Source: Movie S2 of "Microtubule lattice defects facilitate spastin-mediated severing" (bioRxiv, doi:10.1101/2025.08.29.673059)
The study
The authors use purified proteins in vitro to ask whether defects in the microtubule lattice influence severing by the enzyme spastin. Defect density is varied by polymerization conditions, or defects are placed at known positions by joining microtubules end to end (annealing).

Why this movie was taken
It is a control without spastin, testing the mechanical stability of annealed microtubules. GMPCPP-stabilized microtubules of porcine brain tubulin, labelled with either rhodamine or Atto647, were grown slowly, mixed and annealed overnight at 30 °C, so a colour change along a filament marks an annealing site. They are filmed by fluorescence microscopy in a flow cell with ATP, on glass coated with full-length Drosophila kinesin-1 motors. One two-colour panel; magenta is probably rhodamine and cyan Atto647, as in Movie S1, but this is not stated for this movie. The printed clock appears to be min:s and ends at 02:26. Scale bar 10 µm.

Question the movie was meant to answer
How do annealed microtubules behave while kinesin-1 motors move them, and do they stay whole or come apart at annealing sites?

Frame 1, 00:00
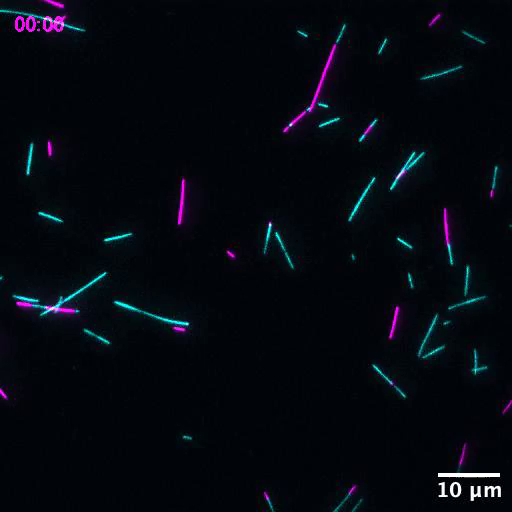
Kinesin-1 motors on the glass present their heads to stabilized microtubules. In gliding assays generally, each motor uses ATP to step toward the plus end, so the microtubule is driven over the surface with its minus end leading. GMPCPP, which hydrolyses very slowly, keeps the tubulin lattice from depolymerizing, so a sudden loss of length here would more likely mean breakage than normal disassembly. Annealing joins two finished lattices end to end, and mismatched protofilament numbers or imperfect ends could leave defects at the joint. Without spastin, the movie asks whether pushing, pulling and bending by motors is enough to part these joints.

At the start, microtubules lie in focus along the surface in many orientations, mostly about 2–10 µm long. Many carry a single label, but several switch between probable rhodamine and Atto647 segments within one continuous line, marking annealing sites, and some carry more than one switch. The longest composite has a straight label junction near one end and a sharp bend near a short segment of the other label, which could be a flexed joint or two microtubules touching. Elsewhere filaments cross, so not every label change is a joint. One frame cannot show gliding; the next ones must.

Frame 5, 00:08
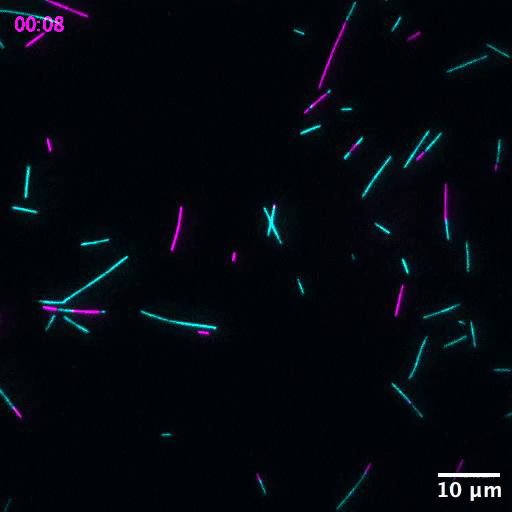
Kinesin-1 is now clearly driving the microtubules: each glides along its own axis in its own direction, set by its polarity. Most cover about 4 µm in 8 s, roughly 0.5 µm/s. Such sustained, directed motion fits motors using ATP, although another kinesin gliding assay reports 0.87–0.97 µm/s (PMC3108588). The clearly traceable annealed composites move as single units with unchanged label patterns, so both sides of each joint are probably aligned with the same polarity and pulled the same way. One composite keeps a slight kink at its joint yet stays continuous, and the multi-segment one stays whole as other microtubules cross it.

The sharp bend noted earlier in the longest composite was probably two touching microtubules: the shorter one slides past the other's trailing end on its own heading, and both keep their lengths. Likewise, the new V near the multi-segment composite forms when two independent Atto647 microtubules meet. A rhodamine microtubule curves as its leading end turns, without breaking. No clear joint failure is visible yet.

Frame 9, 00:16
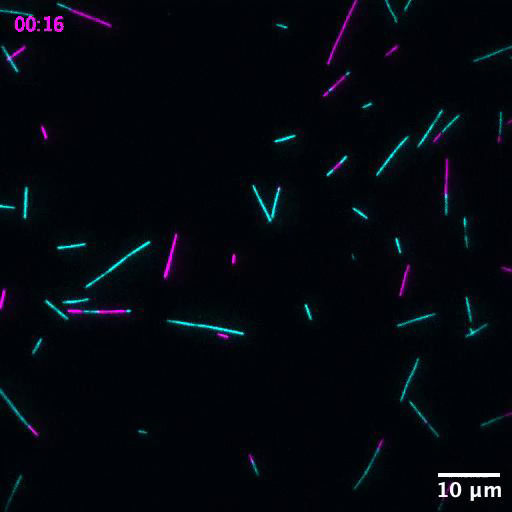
Kinesin-1 keeps gliding the annealed microtubules at about 0.5 µm/s, and the joints that can be followed hold. The most informative is the rhodamine–Atto647 composite that was kinked at its joint: within a few seconds it straightens as it advances, with both segments keeping their lengths. That joint, or the lattice beside it, is therefore flexed reversibly rather than torn; its trailing part is probably drawn into line by motors along the path. The multi-segment composite and a three-segment Atto647–rhodamine–Atto647 one also keep their label order. The latter glides opposite to nearby microtubules lying on nearly the same axis, so lattice polarity, not flow, sets direction.

The V beside the multi-segment composite has separated into two intact filaments, confirming it was a contact. Two Atto647 microtubules that formed an X slide apart into a V, both whole. Two very short ones hardly move, probably held by inactive motors or stuck to the glass. Composites leaving the field are carried out, not broken.

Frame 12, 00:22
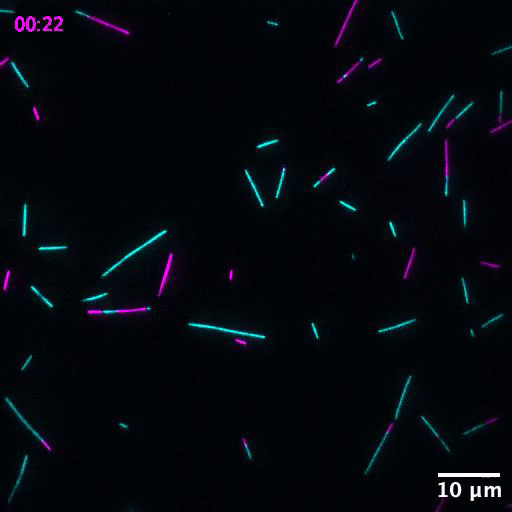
Kinesin-1 keeps driving the microtubules at about 0.5 µm/s, and I see no annealing joint part. The multi-segment composite is the strongest test: it advances about 3 µm while its leading part bends gently to one side, yet the lattice stays continuous and its label order holds. Motors probably catch the leading tip slightly off axis and steer the rest behind it.

Encounters keep producing joint look-alikes. A composite gliding with its short rhodamine segment in front now meets the end of an oncoming Atto647 microtubule, so the two resemble one three-part filament. Their opposite headings show this is contact, not new annealing.

Other contacts come apart harmlessly: the two Atto647 microtubules of the central V separate at full length. At another contact, two microtubules leave and a very short Atto647 piece remains. It is not a fragment: a very short Atto647 microtubule glided into this spot on its own by about 00:10, at roughly 0.3 µm/s, before the two longer ones covered it, and both of those leave at about their earlier lengths.

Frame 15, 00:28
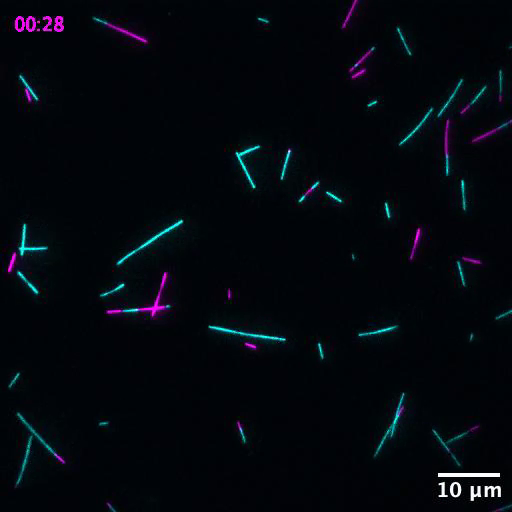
Kinesin-1 keeps the annealed microtubules gliding at about 0.5 µm/s, and now they withstand being crossed as well as bent. A rhodamine microtubule runs into the leading rhodamine segment of the multi-segment composite and passes across it at a steep angle. Neither filament stops, visibly deflects or breaks, and the composite's label order holds. One filament probably rides over the other: in another gliding assay, microtubules are not confined to one plane and their height varies between bound motors (PMC6510761). The load on the nearby joints is therefore probably small.

The three-part look-alike resolves as contact: the rhodamine-tipped composite and the oncoming Atto647 microtubule slide past each other, both whole. New T-shapes arise where Atto647 and composite microtubules meet, so they are encounters, not branches.

A rhodamine–Atto647 composite curves gently as its rhodamine end leads, without parting. One very short Atto647 microtubule turns markedly as it advances, probably because few motors hold it. I see no joint failure.

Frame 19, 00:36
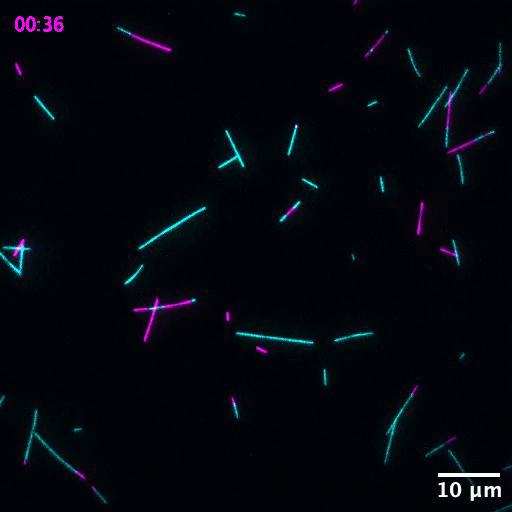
Kinesin-1 keeps most filaments gliding at about 0.5 µm/s, and an annealing joint has now been crossed directly without parting. As the multi-segment composite and the rhodamine microtubule slide past each other, their crossing point passes from the composite's front rhodamine segment over the rhodamine–Atto647 joint and onto the Atto647 segment behind it. The composite neither stalls nor changes its label order. If one filament rides over the other, as suggested, the force at the joint is probably small, so this is a mild test.

Not every crossing is so free. In a crowd near the edge, two single-label Atto647 microtubules cross at a right angle while a short rhodamine one and a third Atto647 one also overlap them. Both crossing filaments slow to about 0.2 µm/s, without breaking, so they probably obstruct each other.

Elsewhere, a short rhodamine microtubule slides past an Atto647 one, briefly looks like its end segment, then separates; their earlier overlap and opposite headings rule out a snapped joint. The central Atto647 pair also cross and keep their lengths. Two composites meeting at an angle now mimic a bent joint. A short Atto647 microtubule curves as it turns, without breaking. I see no joint failure.

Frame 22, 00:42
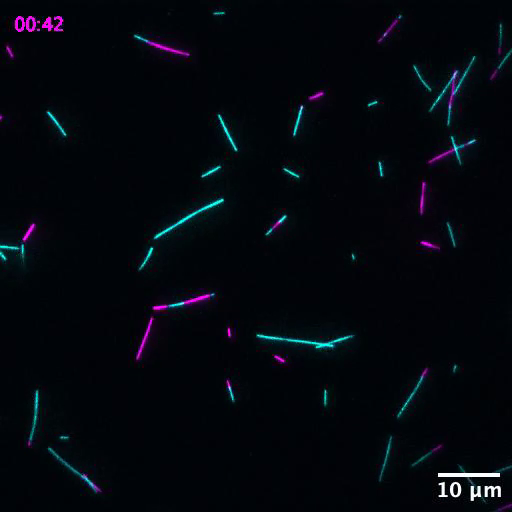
Kinesin-1 carries the multi-segment composite clear of the rhodamine microtubule crossing it. The crossing point passes over another joint, from the inner Atto647 segment to the trailing rhodamine segment, then slips off. Both filaments keep their lengths and the composite its label order, still gliding at about 0.5 µm/s. At least two of its joints have now survived crossing, though the force there is probably small.

The crowd near the edge shows a harder encounter. One of the two crossing Atto647 microtubules stops with its rear end at the crossing, and the other nearly stops (about 0.1 µm/s at 00:38). The stopped one then swings its leading part sideways by more than 1 µm while its rear stays put, and that free part dims and blurs. Its front has probably come off the motors and lifted from the glass, rather than lost tubulin. The other regains speed and leaves, so the jam ends by detachment, not breakage.

A long Atto647 microtubule meets an oncoming one tip to tip. They briefly resemble one bent filament, then overlap as each continues on its heading: end contact alone does not anneal them. The composites that mimicked a bent joint separate intact; one is now crossed by an Atto647 microtubule at or near its own joint and holds. I see no joint failure.

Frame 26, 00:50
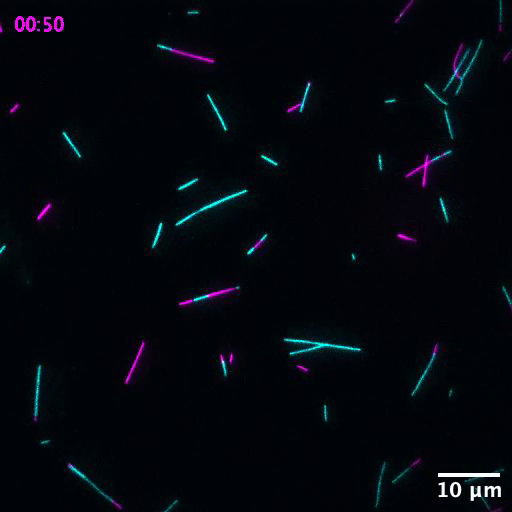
Kinesin-1 keeps gliding the filaments at about 0.5 µm/s, but one composite now bends sharply. Within a crowded group, its rhodamine segment advances in front and bows into a hook close to the joint with its Atto647 segment. The rhodamine lattice keeps about its earlier length, so it is flexed, not shortened. Probably motors push from behind while the front is briefly held or steered aside. Neighbouring filaments hide whether the joint is still continuous.

Elsewhere joints hold. The multi-segment composite straightens with its label order intact, and the composite crossed near its joint is released whole, then crossed again on its rhodamine side. A rhodamine mark slides backward along an Atto647–rhodamine filament near the edge. It is not a moving joint: it tips a second, shorter Atto647 microtubule that had entered from the edge on the opposite heading at 00:28–00:36 and now overlaps the first.

The dimming single-label microtubule blurs further, drifts and almost vanishes, which favours detachment from the glass over lattice loss. I see no definite joint failure.

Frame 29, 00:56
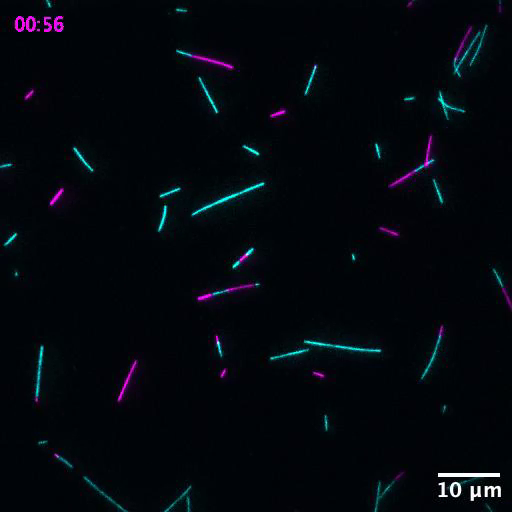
Kinesin-1 pulls the hooked composite through its bend without parting it. The rhodamine segment straightens as it moves on at about its earlier length, while its joint and short Atto647 segment now occupy the turn. The bend stays nearly in place as the lattice slides through, so motors probably steered the leading tip and the rest followed, rather than the front being held. The joint appears continuous, although neighbours still crowd it.

The filament near the edge whose rhodamine mark slid backward opens into two pieces, but this is not breakage. A short rhodamine-tipped Atto647 microtubule and a long one leave in opposite directions, each at about 0.5 µm/s, and their overlap had been brighter. This confirms two antiparallel neighbours.

The composite crossed on its rhodamine side lets the crossing point pass over its joint onto Atto647, label order intact. The multi-segment composite bows gently and another curves behind its rhodamine tip; both hold. I see no joint failure.

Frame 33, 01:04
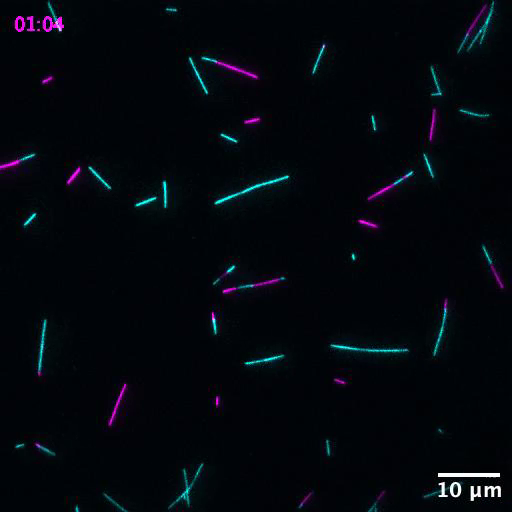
Kinesin-1 draws the whole hooked composite through its turn, and the annealing joint comes out intact. Its trailing Atto647 segment, still bent at 00:56, now lies in line behind the rhodamine segment as the crowded filaments spread apart. The joint and neighbouring lattice probably flexed elastically behind a motor-steered tip, which strengthens the earlier reading.

The composite being crossed glides free of the rhodamine microtubule with its joint intact, and the rhodamine-tipped composite near the edge partly straightens without parting. A single-label Atto647 microtubule also straightens as it passes a neighbour, so bends relax in ordinary lattice too.

The Atto647–rhodamine–Atto647 composite keeps its length, about 4.5 µm, and label order at roughly 0.55 µm/s, but its front and middle dim while its rear stays bright. Its front may have lifted slightly from the glass; partial lattice loss cannot be excluded. I see no joint failure.

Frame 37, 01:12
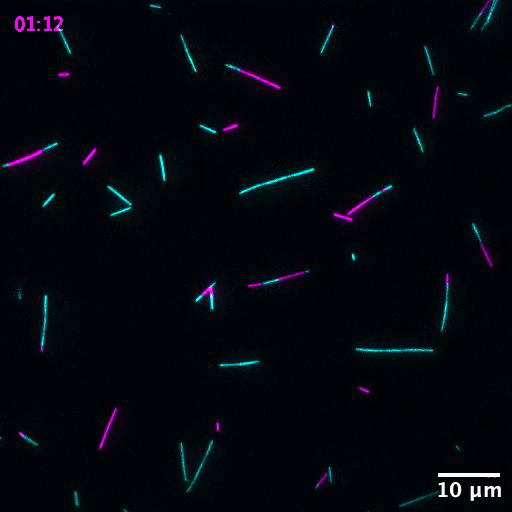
Kinesin-1 keeps gliding the filaments at about 0.5 µm/s, and the composite suspected of losing lattice proves whole. The front and middle of the Atto647–rhodamine–Atto647 composite brighten again as it advances, while its rear now dims. All three segments remain and its length is close to 4.5 µm. The dim zone stays at about the same place on the glass as the lattice slides through, so uneven local illumination or a local height difference is more likely than lost tubulin or a lifted front.

A short rhodamine-tipped Atto647 composite now drives its leading tip into the rhodamine middle of that filament, mimicking a branch. Elsewhere two Atto647 microtubules form a V as one tip reaches the other's trailing end.

Other joints hold: the composite freed from crossing keeps its length, about 8 µm, and its label order while meeting a short rhodamine microtubule. The rhodamine-tipped composite near the edge straightens further, as does the long Atto647 microtubule, so bending again relaxes elastically. I see no joint failure.

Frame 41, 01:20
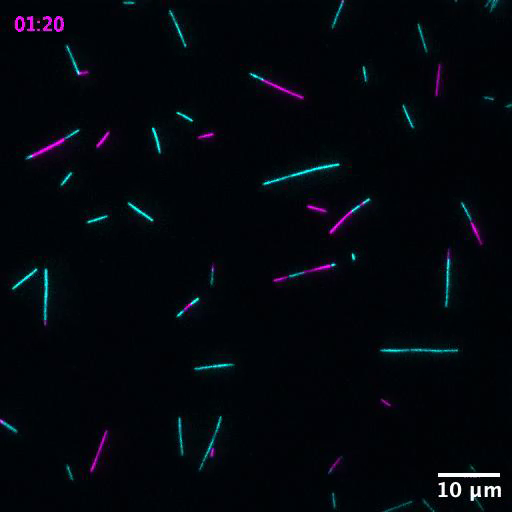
Kinesin-1 appears to capture a microtubule from solution. A faint Atto647 blur has wandered beside the long rhodamine-tipped Atto647 filament since about 01:12. It now gives way within about 2 s to a sharp Atto647 microtubule about 5 µm long, already gliding along its own axis at about 0.5 µm/s. Probably motors bound lattice floating just above the glass and pulled it down. The microtubule that lifted off nearby at about 00:42 was also about 5 µm long, so it may be the same one, but nothing was visible there for about 10 s in between. Either way, sudden appearances and losses need not mean assembly or breakage.

The branch-like contact resolves: the short rhodamine-tipped composite crosses the Atto647–rhodamine–Atto647 one, and both leave with label order intact. The short one then dims about where the other had, supporting a fixed dim zone.

The 8 µm composite touches the short rhodamine microtubule, separates whole and curves gently. The central Atto647 V also parts. A new L, where an Atto647 microtubule meets a short rhodamine one, is a contact, not a bent joint. I see no joint failure.

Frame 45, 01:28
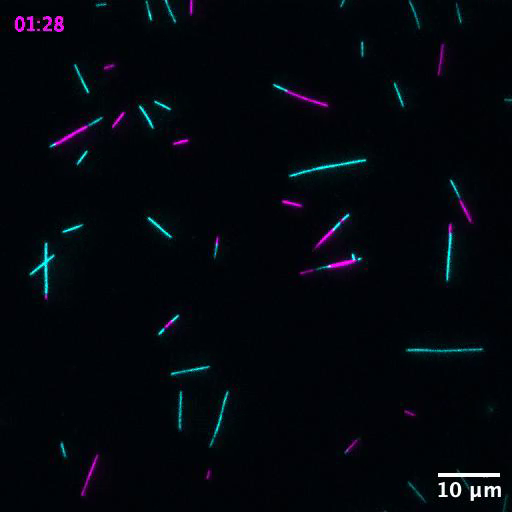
Kinesin-1 keeps the filaments gliding at about 0.5 µm/s, and the multi-segment composite now passes an obstacle that does not move. A very short Atto647 microtubule stays fixed, probably stuck to the glass or held by inactive motors, as the composite's Atto647-tipped front runs past it. The composite neither stalls nor visibly bends, and keeps its label order and roughly 10 µm length. It probably slides over or beside the obstacle, so load on the joints may again be small.

A single-label Atto647 microtubule crosses the long rhodamine-tipped one, turning a V into an X; neither is deflected. The L opens into two intact filaments, and a rhodamine mark leaves another Atto647 microtubule in the opposite direction, showing it was a separate neighbour.

The short rhodamine-tipped composite dims further, then brightens at the same length as it moves on, strengthening the fixed dim zone reading. A curved Atto647 microtubule straightens, while another composite bows gently and holds. I see no joint failure.

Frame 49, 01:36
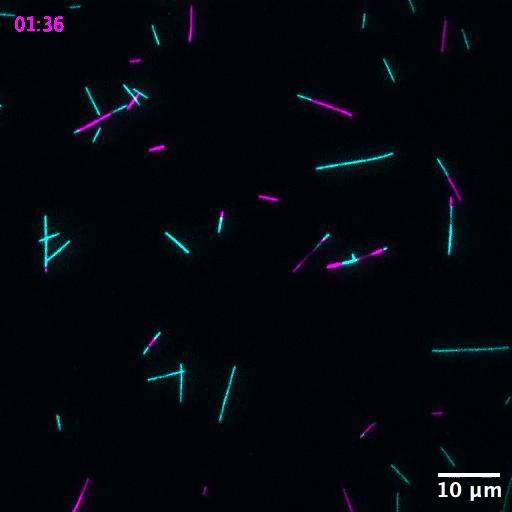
Kinesin-1 now pulls the multi-segment composite's joints, not just its tip, past the immobile short Atto647 microtubule. At about 0.5 µm/s, its front rhodamine segment and the joint behind it slip by, leaving the inner Atto647 segment alongside. Label order and length hold, so these joints probably met little resistance.

Its trailing segments brighten as they leave an area where the neighbouring rhodamine-fronted composite, gliding the other way, dims on entering. Opposite changes at nearly one place further support uneven illumination or surface height over tubulin loss. The composite that was bowed straightens without parting, so its bend was elastic.

Contacts multiply. Two Atto647 microtubules reach opposite sides of a three-segment composite, while a short rhodamine one crosses Atto647 filaments at its front. Elsewhere, a rhodamine-tipped filament closes to within about 0.5 µm of another composite's rhodamine tail; they were about 3 µm apart earlier, so the angle they form is not a bent joint. I see no joint failure.

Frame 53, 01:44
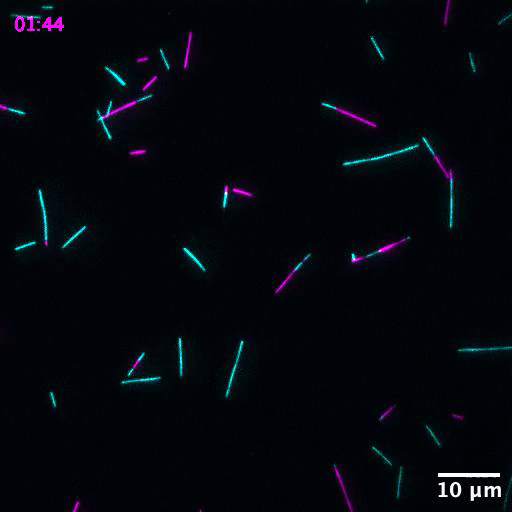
Kinesin-1 draws nearly the whole multi-segment composite past the immobile short Atto647 microtubule. Only its trailing rhodamine segment remains alongside, so the joint ahead of that segment has slipped by too. The composite keeps its label order, about 10 µm length and roughly 0.5 µm/s, so the stuck microtubule probably offers little resistance.

Another three-segment composite is crossed from opposite sides by two Atto647 microtubules at almost the same time. As it advances, their crossing points shift from its rhodamine middle to near its rear joint, yet all three filaments stay whole: a double encounter, though probably still a low load. Two other Atto647 microtubules with similar headings converge into one brighter line, probably lying side by side rather than annealed.

The rhodamine-fronted composite rebrightens from its front backward at unchanged length, again fitting a fixed dim zone. The long Atto647 filament with a rhodamine tail curves as its front turns, and its joint holds. The rhodamine tip and rhodamine tail that were closing have now met and mimic a bent joint, both members at full length. I see no joint failure.

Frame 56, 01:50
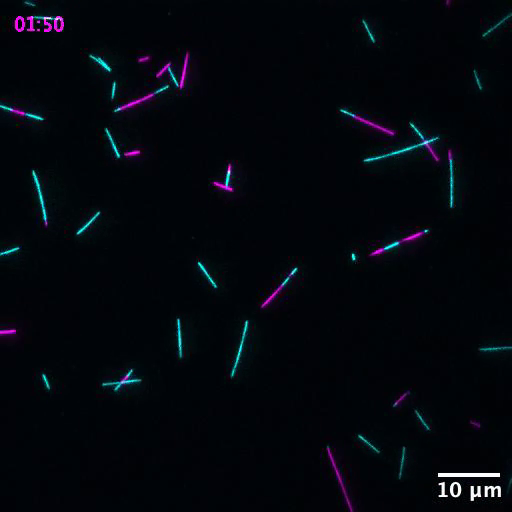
Kinesin-1 resolves the double encounter without breaking anything: as the three-segment composite advances at about 0.5 µm/s, both crossing Atto647 microtubules slip off its rear end, and all three keep their lengths. The bent-joint mimic also separates into two full-length composites, confirming it was a contact. One of them is then crossed by the long Atto647 microtubule, whose crossing point moves along its Atto647 segment to the joint itself. Neither filament visibly deflects, so the load there is again probably small.

The multi-segment composite clears the immobile short microtubule with label order and about 10 µm length intact. The short rhodamine-tipped composite is met near its joint by a rhodamine microtubule, and their contact then shifts to its trailing end without a break. The two Atto647 microtubules that had merged now splay apart at the front, supporting side-by-side overlap rather than annealing. The Atto647 filament with a rhodamine tail straightens, again consistent with elastic bending. I see no joint failure.

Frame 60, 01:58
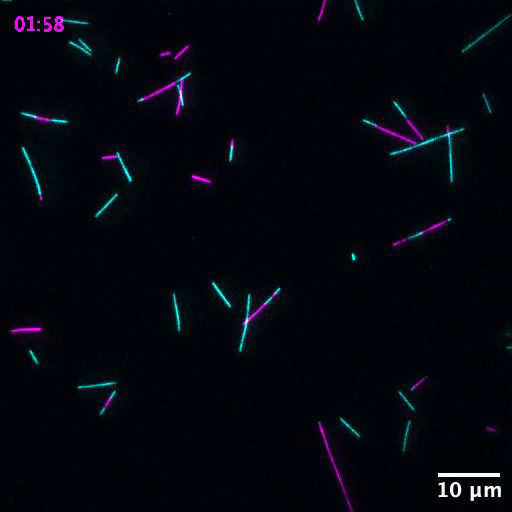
Kinesin-1 keeps the filaments gliding at about 0.5 µm/s, and one long Atto647 microtubule now tests several composites in turn. Its crossing point leaves the joint reached at 01:50 and runs along that composite's rhodamine segment almost to the rear end. Farther forward, it lies across the rhodamine-tipped filament at or near its joint, while another composite's leading rhodamine tip reaches its side. All keep their lengths and label order without stalling, so the crossing load is probably still small.

Elsewhere a three-segment composite pushes its Atto647 front across two descending microtubules without parting, and the 4.5 µm composite slips free of its crossing neighbour whole. The Atto647 filament with a rhodamine tail, straight a moment ago, curves again as its front turns, so its lattice takes repeated bending. The two splayed Atto647 microtubules are now separate, confirming overlap. A short rhodamine microtubule crosses an Atto647 one and leaves by its trailing end, briefly mimicking a bent joint. The multi-segment composite dims but stays about 10 µm long. I see no joint failure.

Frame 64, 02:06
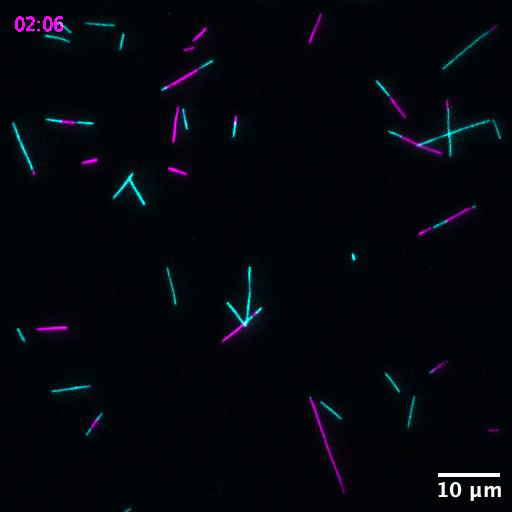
Kinesin-1 now drives two Atto647 microtubules onto one rhodamine-fronted composite at almost the same point, and it holds. As the composite advances about 4–5 µm, the crossing by the first moves back along its rhodamine front to about its joint. There the first microtubule's trailing end and the second's leading tip meet, mimicking a three-way branch. All keep their lengths and none stalls; the first curves only slightly, so the load is probably modest.

The long Atto647 microtubule releases one composite whole, while its trailing end lies across another's rhodamine segment. Its crossing of the rhodamine-tipped filament shifts from the joint onto Atto647 lattice, and its own front now touches a short microtubule, mimicking a hook.

The three-segment composite leaves both neighbours whole, and the Atto647 filament with a rhodamine tail straightens again, supporting elastic bending. The multi-segment composite stays about 10 µm long. I see no joint failure.

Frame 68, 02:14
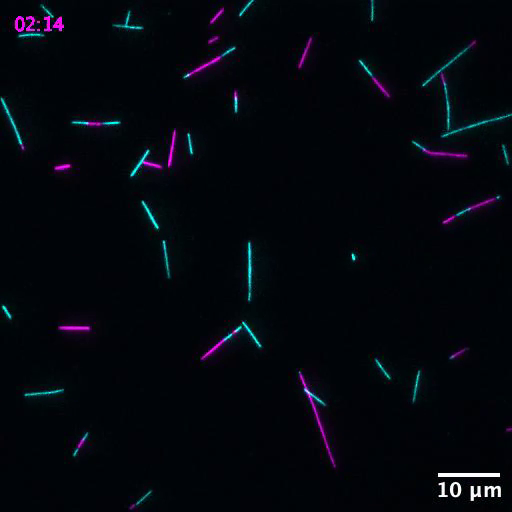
Kinesin-1 now bends an annealed composite right at its joint, and the joint holds. The composite's leading rhodamine tip veers aside, and the bend stays nearly in place as the lattice glides through it at about 0.5 µm/s, passing from the rhodamine segment to the rhodamine–Atto647 joint. The turn there is roughly 30°, with no gap and both segments at full length. As with the earlier hook, motors probably steered the tip and the rest followed, flexing the joint rather than tearing it.

The branch on the rhodamine-fronted composite resolves. The first Atto647 microtubule leaves and straightens, while the second crosses back over the Atto647 rear to its trailing end. The hook at the front of the long Atto647 microtubule also opens.

The rhodamine-tipped filament it crossed curves as its tip meets another composite, and a short rhodamine microtubule reaches an Atto647 one's side, so these junctions are new contacts. The multi-segment composite bows slightly at about 10 µm. I see no joint failure.

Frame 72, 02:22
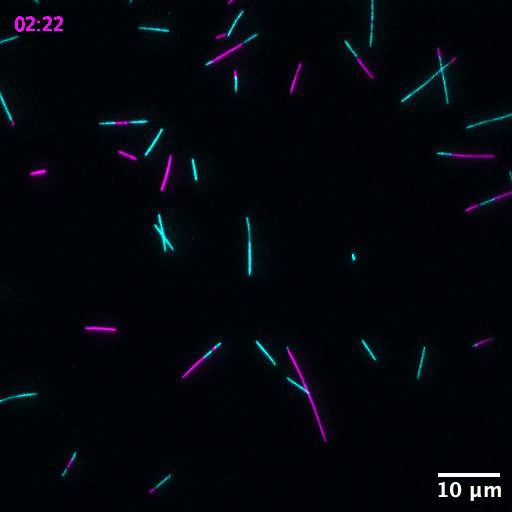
Kinesin-1 pulls the composite that was bent at its joint clear of the turn. It is now almost straight, with both segments at full length, about 9 µm in all. The roughly 30° bend has therefore relaxed, which strengthens the reading that joint and lattice flexed elastically rather than tore. Gliding remains about 0.5 µm/s.

The rhodamine-tipped filament straightens and passes across the composite it had met, forming an X. The contact, once at its leading tip, now lies behind its joint on Atto647 lattice. Neither filament breaks, so this joint is probably crossed at low load.

Two oncoming Atto647 microtubules touch tip to tip, briefly mimic one bent filament, then cross at unchanged lengths: contact, not annealing. A short rhodamine microtubule also crosses an Atto647 one and separates whole, while another Atto647 microtubule slips back to its trailing end across a long rhodamine filament.

The multi-segment composite's front leaves the field; its visible label order is intact. I see no joint failure.

